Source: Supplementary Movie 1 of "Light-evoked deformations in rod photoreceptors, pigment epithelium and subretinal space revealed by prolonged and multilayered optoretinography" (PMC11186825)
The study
The authors use phase-resolved optical coherence tomography (OCT) in living, anaesthetised wild-type Brown Norway rats to measure nanometre-scale changes in outer retinal layers around a light stimulus, with motion correction and automatic sorting of the phase signals by layer.

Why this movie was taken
To map two layer signals across a 12° field (about 0.8 mm) with a single flash (500 nm, 0.10% bleach level). It is computed from repeated OCT volumes, 8 per second for 5 s, including a 1 s baseline; the clock is printed, with the flash taken as time 0. Left panel: photoreceptor outer segments (OS). Right panel: subretinal space (SRS), from the retinal pigment epithelium to the external limiting membrane. Both are en-face views of the same area. Colour is change in optical path length: red positive (expansion), blue negative (contraction), white zero, scale -80 to +80 nm. Dashed lines outline locations blocked by large blood vessels. Scale bars 100 µm.

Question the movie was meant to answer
Does optical path length change in each layer around the flash, and how is any change distributed over time and across the field?

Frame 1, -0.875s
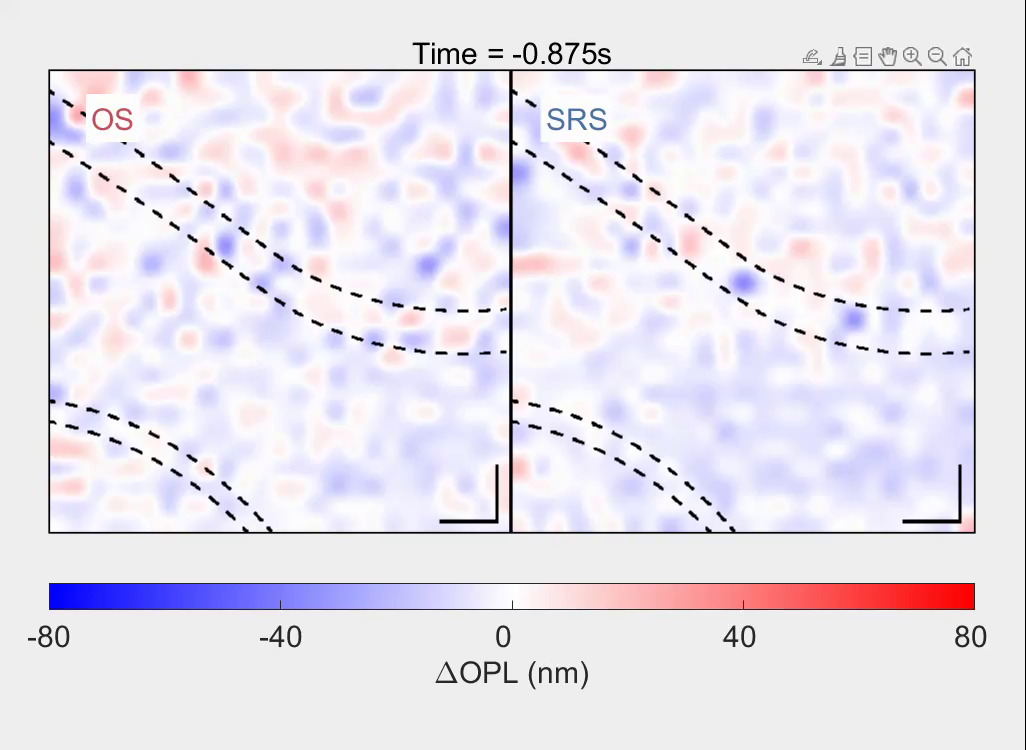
The living rat's outer retina is at rest before the flash, with its photoreceptors and pigment epithelium holding near-constant optical thickness. Rods make up nearly all rat photoreceptors, and their outer segments are stacks of rhodopsin-packed discs. In darkness, cation channels held open by cGMP carry a steady current. Absorbed light activates rhodopsin, then transducin and phosphodiesterase, so cGMP falls and the channels close. The retinal pigment epithelium wraps the outer segment tips and moves ions and water out of the subretinal space, while junctions between Müller glia and photoreceptors form the external limiting membrane on the other side.

A 500 nm flash lies near rhodopsin's absorption peak, and bleaching 0.10% would hit roughly 100,000 molecules per rod, probably enough to saturate the current. The experiment asks whether this cascade, or the water and ion shifts that follow, changes the optical path through either layer, by swelling, shrinkage or altered refractive index.

At -0.875 s neither layer shows a coordinated change: small positive and negative patches, mostly under about 20 nm, are scattered through both. The SRS leans faintly negative across one lower region, but with no stimulus yet, residual motion or phase noise is the likelier cause.

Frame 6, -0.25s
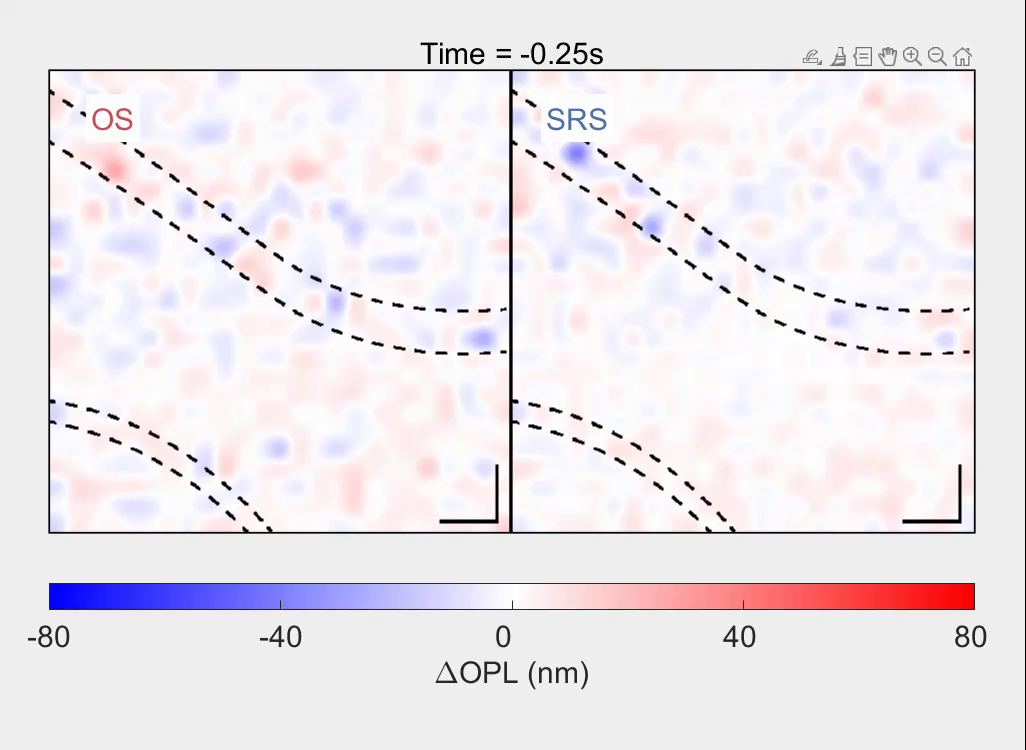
The outer retina stays at rest through this stretch of baseline: neither the outer segments nor the subretinal space lengthens or shortens in a sustained way. The faint negative lean in the lower subretinal space has gone and is now very slightly positive, which supports reading it as residual motion or phase noise rather than a shift of water by the pigment epithelium.

The strongest spots, some reaching a few tens of nanometres, fall mostly along the larger vessel and change place or sign from one volume to the next. Photoreceptors there are probably not behaving differently; flowing blood scatters and weakens the light reaching them, so phase is poorly measured. Away from the vessels, most values stay within roughly 10 to 15 nm of zero. The dark-adapted rods and their surroundings are therefore steady enough on this timescale that a field-wide change of a few tens of nanometres after the flash should stand out.

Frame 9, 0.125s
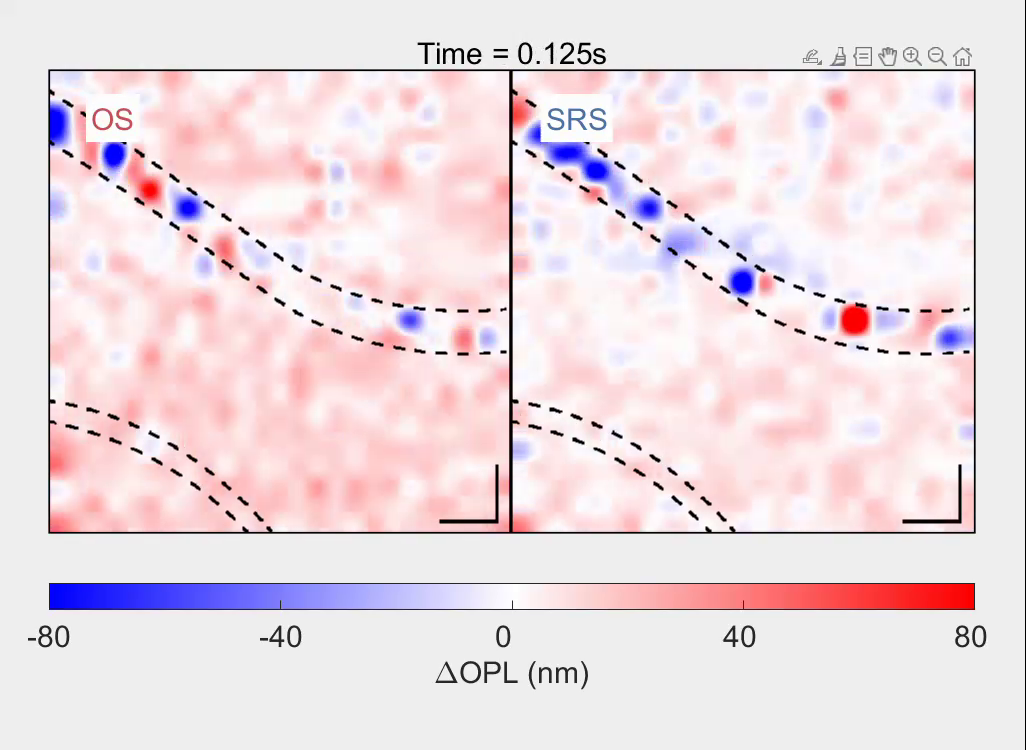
The rod outer segments have begun to lengthen optically. At time 0 they still sit within about 3 nm of baseline, but one volume later, within about 125 ms, they read positive across almost the whole field, averaging about 10 nm: roughly 8 nm above the larger vessel and 11 nm below it. Such a broad, same-sign shift fits many rods responding together. Phototransduction is fast enough to drive it: activated rhodopsin turns on transducin and phosphodiesterase within this time, and in mice lacking rod transducin such elongation was absent (reviewed in PMC11848411). Water drawn in by the freed products is a leading proposal for swelling in other studies, but the movie cannot separate longer outer segments from a changed refractive index. Any millisecond-scale contraction would be missed at 8 volumes per second.

The subretinal space gains much less, only 2 to 3 nm, to an average near 5 nm. That is barely beyond its slow upward drift during baseline, so a separate response there is not yet established. The saturated spots of both signs along the vessel remain probable phase errors beneath flowing blood, not local swelling or shrinkage.

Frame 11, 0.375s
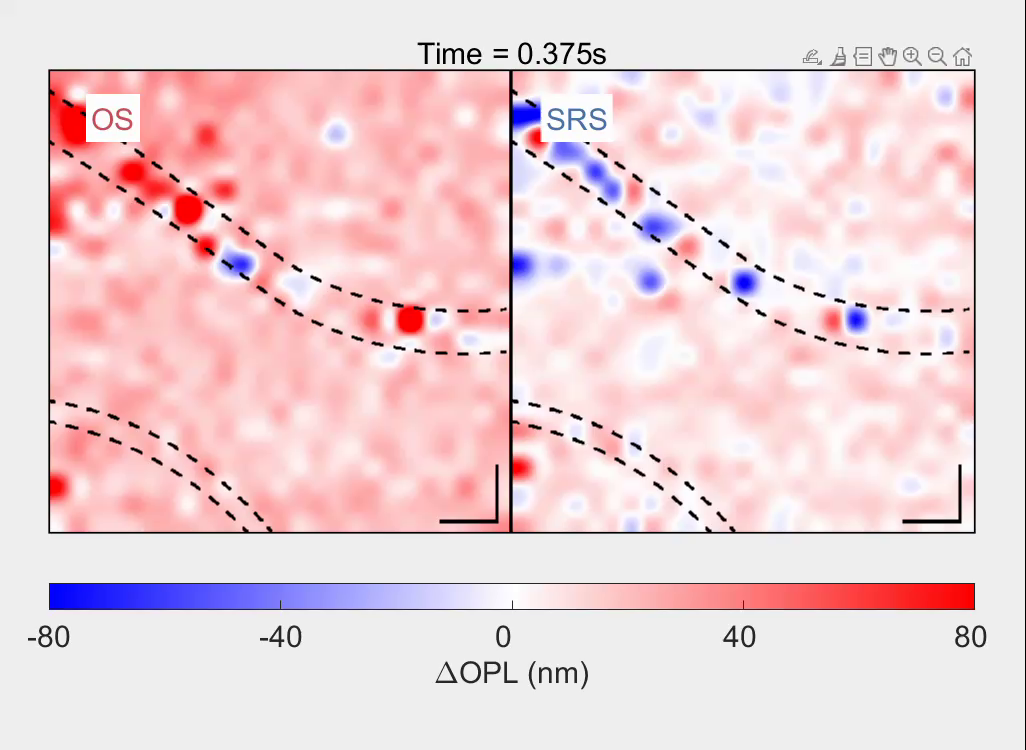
The rod outer segments keep lengthening optically, with most of the gain coming early. They rise from about 10 nm to 17 nm by 0.25 s, then only to about 19 nm by 0.375 s. Rods above the larger vessel, which lagged at first, have caught up, so the response is now nearly uniform, as expected if evenly lit rods run the same cascade.

A flash this strong would probably close the cGMP-gated channels within tens of milliseconds, so growth beyond 125 ms points to something slower than channel closure itself. Water entering as phototransduction frees solutes in the outer segment is a plausible cause.

The subretinal space creeps up from about 5 to 7 nm on average, still patchy, slightly more than its baseline drift would give. Because the span from pigment epithelium to external limiting membrane includes the outer segments, yet gains some 11 nm less than they do, the rest of the span must have lost optical path, perhaps where the outer segment tips meet the pigment epithelium, but the site is a guess.

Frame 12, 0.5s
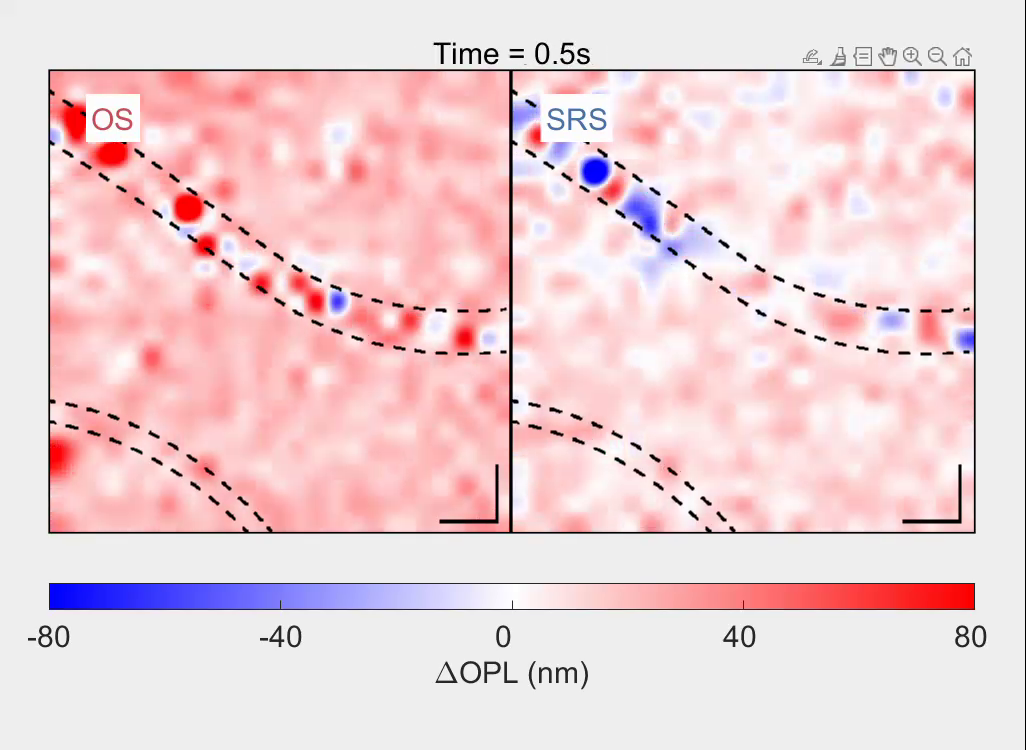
The rod outer segments hold the length they gained rather than continuing to grow at the early pace. They stay near 19 nm across the field, on both sides of the larger vessel, rising by only about half a nanometre. The quick phase therefore seems largely complete by about 0.25 s, and nothing has yet started to reverse. After so strong a flash, phosphodiesterase probably remains active and the channels closed, so the conditions that drove the lengthening would persist. A plateau could mean that water entry now roughly balances the solutes freed by the cascade, or that slower growth is too small to resolve over 125 ms.

The subretinal space rises a little further, from about 7 to 9 nm on average, and fewer patches remain at or below zero. This step is small, but it continues a climb seen in every volume since the flash, so a slow response may already be under way there. Negative values still cling to the larger vessel and spill just below it, where they are probably phase errors rather than local water loss to the pigment epithelium.

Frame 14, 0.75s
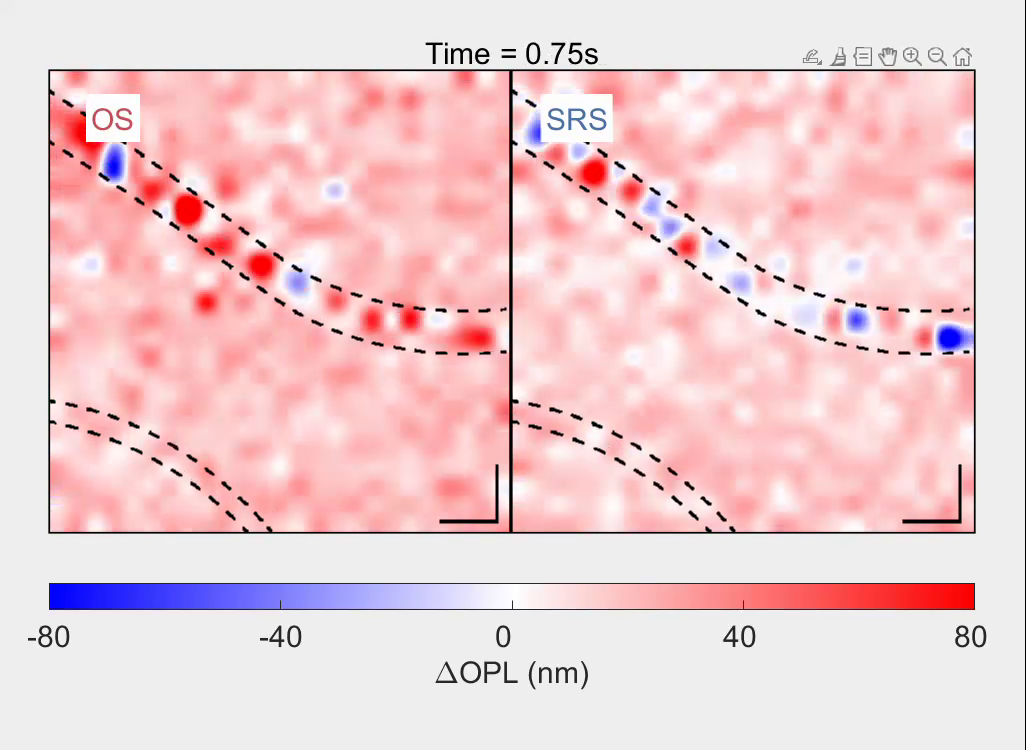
The subretinal space is now clearly expanding on its own, slower course while the rod outer segments hold the length they gained. Its average rises from about 9 nm at 0.5 s to 15 nm at 0.75 s, stepwise over successive volumes and equally on both sides of the larger vessel, as nearly all the near-zero or slightly negative patches turn positive. The outer segments stay near 20 nm, their highest level so far, so their plateau continues without visible reversal.

This timing suggests that the subretinal rise is not simply passed on from the outer segments, whose quick phase was largely over by 0.25 s. Water may be accumulating around the photoreceptors as the light-suppressed dark current alters ion exchange with the pigment epithelium and Müller glia. In animal models, light enlarges the subretinal space and raises its water content (PMC13274775). The rise is small beside the scatter between patches but large beside the field average's movement at rest, which is why it can be trusted; a refractive index change could contribute.

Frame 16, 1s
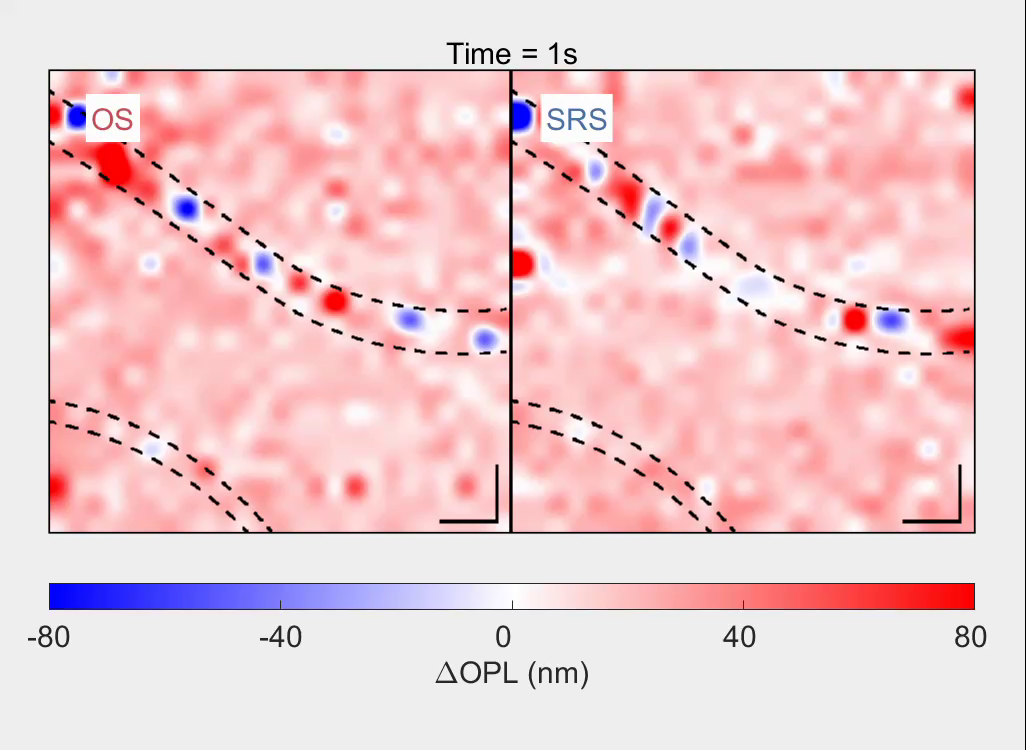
The subretinal space keeps expanding, and its rise has now persisted long enough to look like a real, slower response. From about 15 nm at 0.75 s it climbs to nearly 18 nm by 1 s on both sides of the larger vessel, more slowly than in the previous quarter second, and almost matches the outer segments. The rod outer segments slip from about 20 to 18 nm. The loss is small, but it repeats at each volume, so recovery may be starting.

This span includes the outer segments, so its earlier, smaller gain implies that their lengthening was offset elsewhere between pigment epithelium and external limiting membrane. That offset has now essentially gone. Perhaps water is entering the extracellular space around the rods, or the tissue at the outer segment tips is slowly yielding to the push. A field-wide rise favours a process shared across the lit retina, but the movie cannot separate water gain from mechanical relaxation or an index change.

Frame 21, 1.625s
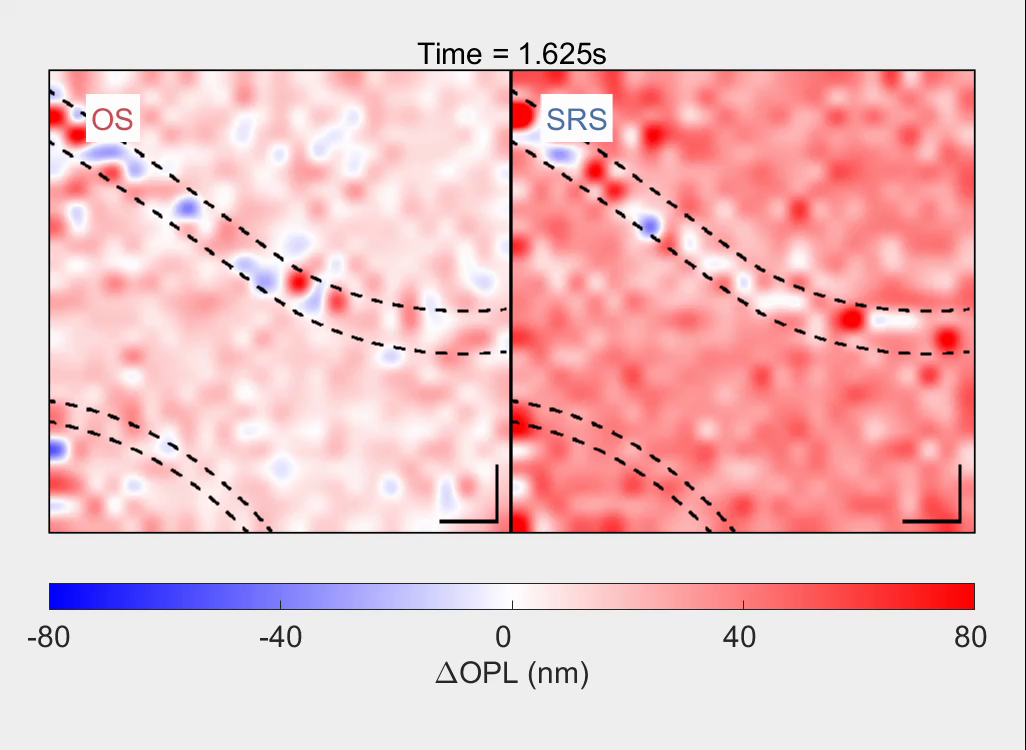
The two layers are now moving in opposite directions: the subretinal space expands steadily while the rod outer segments shorten optically. The subretinal average climbs from about 18 nm to 33 nm, at about 25 nm per second and at every volume, on both sides of the larger vessel. The outer segments drift down from about 18 to 12 nm, again at every volume, with more near-zero patches, so the slight slip suspected at 1 s is now a real decline.

Because the subretinal gain far exceeds the outer segments' own, my earlier idea of tissue simply yielding to their push no longer suffices. The added path must arise elsewhere between the pigment epithelium and external limiting membrane. Water leaving the outer segments would only be redistributed within this span, so fluid is probably also being gained or retained from outside, perhaps as light-driven ion changes alter pigment epithelial or Müller cell transport. Index changes, or partial outer segment recovery or compression, remain possible.

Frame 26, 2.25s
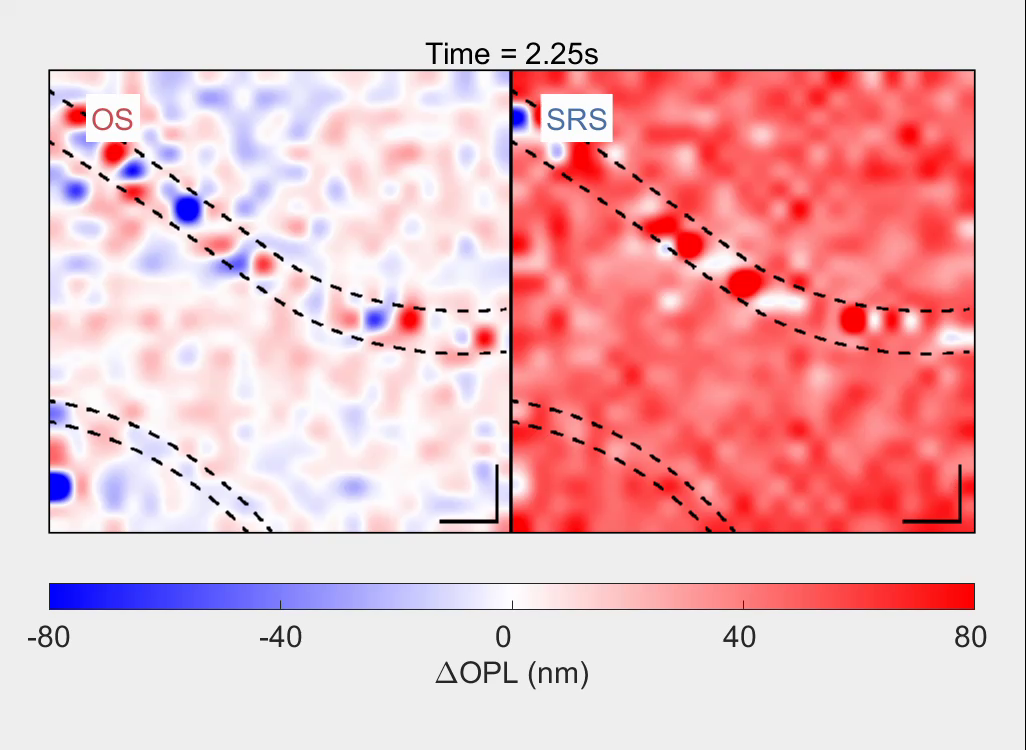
The rod outer segments have lost nearly all the optical length they gained, while the subretinal space keeps expanding but more slowly. The outer segments slide from about 12 nm at 1.625 s to 2 to 3 nm by 2.25 s, with no slowing as they near their dark length. Weak negative patches spread, mainly above the larger vessel, where the average is now about 1 nm against 4 nm below it, but true shortening below baseline is not yet shown.

The subretinal signal rises from about 33 to 46 nm across the field. Most of that gain comes by 2 s, so whatever drives it may be weakening or meeting resistance.

With this bleach, rods are probably still saturated, so the outer segments' return need not mean phototransduction has recovered. Water may be leaving them, or a slower opposing change, such as compression or an index shift, may be cancelling the early swelling. The still-growing subretinal excess fits fluid accumulating outside them, though the movie cannot identify its source.

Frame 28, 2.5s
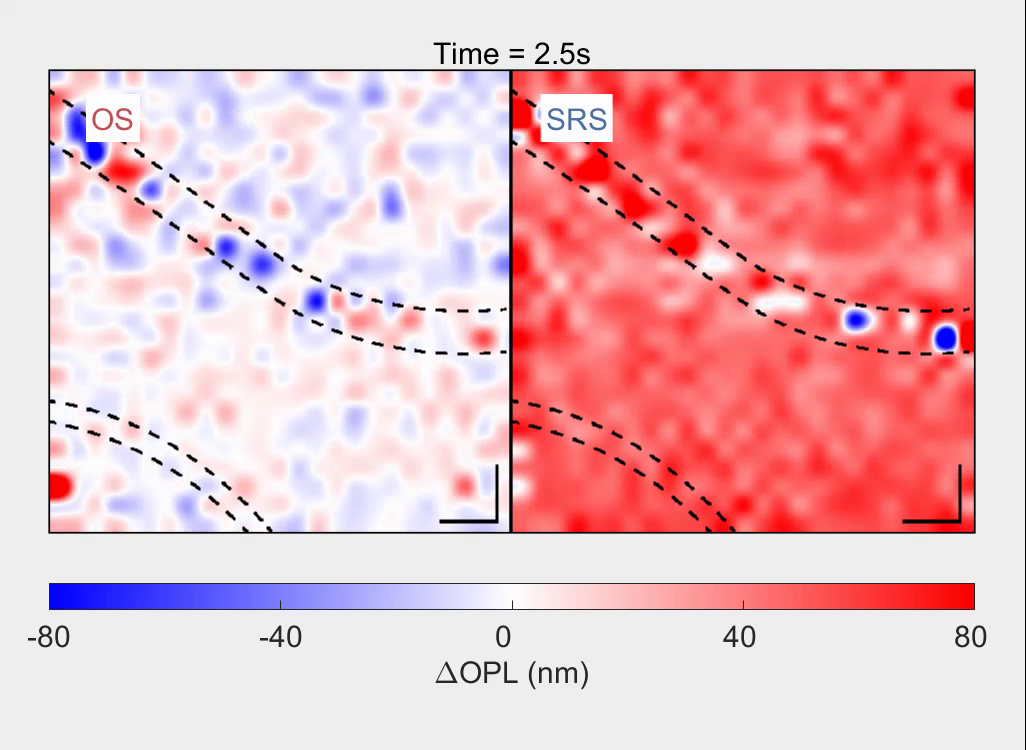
The subretinal space is still expanding, but more slowly: it rises from about 46 to 49 nm, on both sides of the larger vessel, at roughly half its rate before 2 s. Fluid entry may now be only a little ahead of removal or of resistance from the tissue.

The rod outer segments reach their starting optical length on average, having lost another 3 nm or so. With outer segments contributing almost nothing, essentially all the added path must lie elsewhere in the span, perhaps in extracellular fluid around the rods, at their tips by the pigment epithelium, or in the inner segments. Outer segments above the larger vessel average about 3 nm below baseline, while those below it remain about 2 nm above. The upper rods have led the decline for several volumes, which hints at uneven shortening, but the difference is small and individual patches still change between volumes.

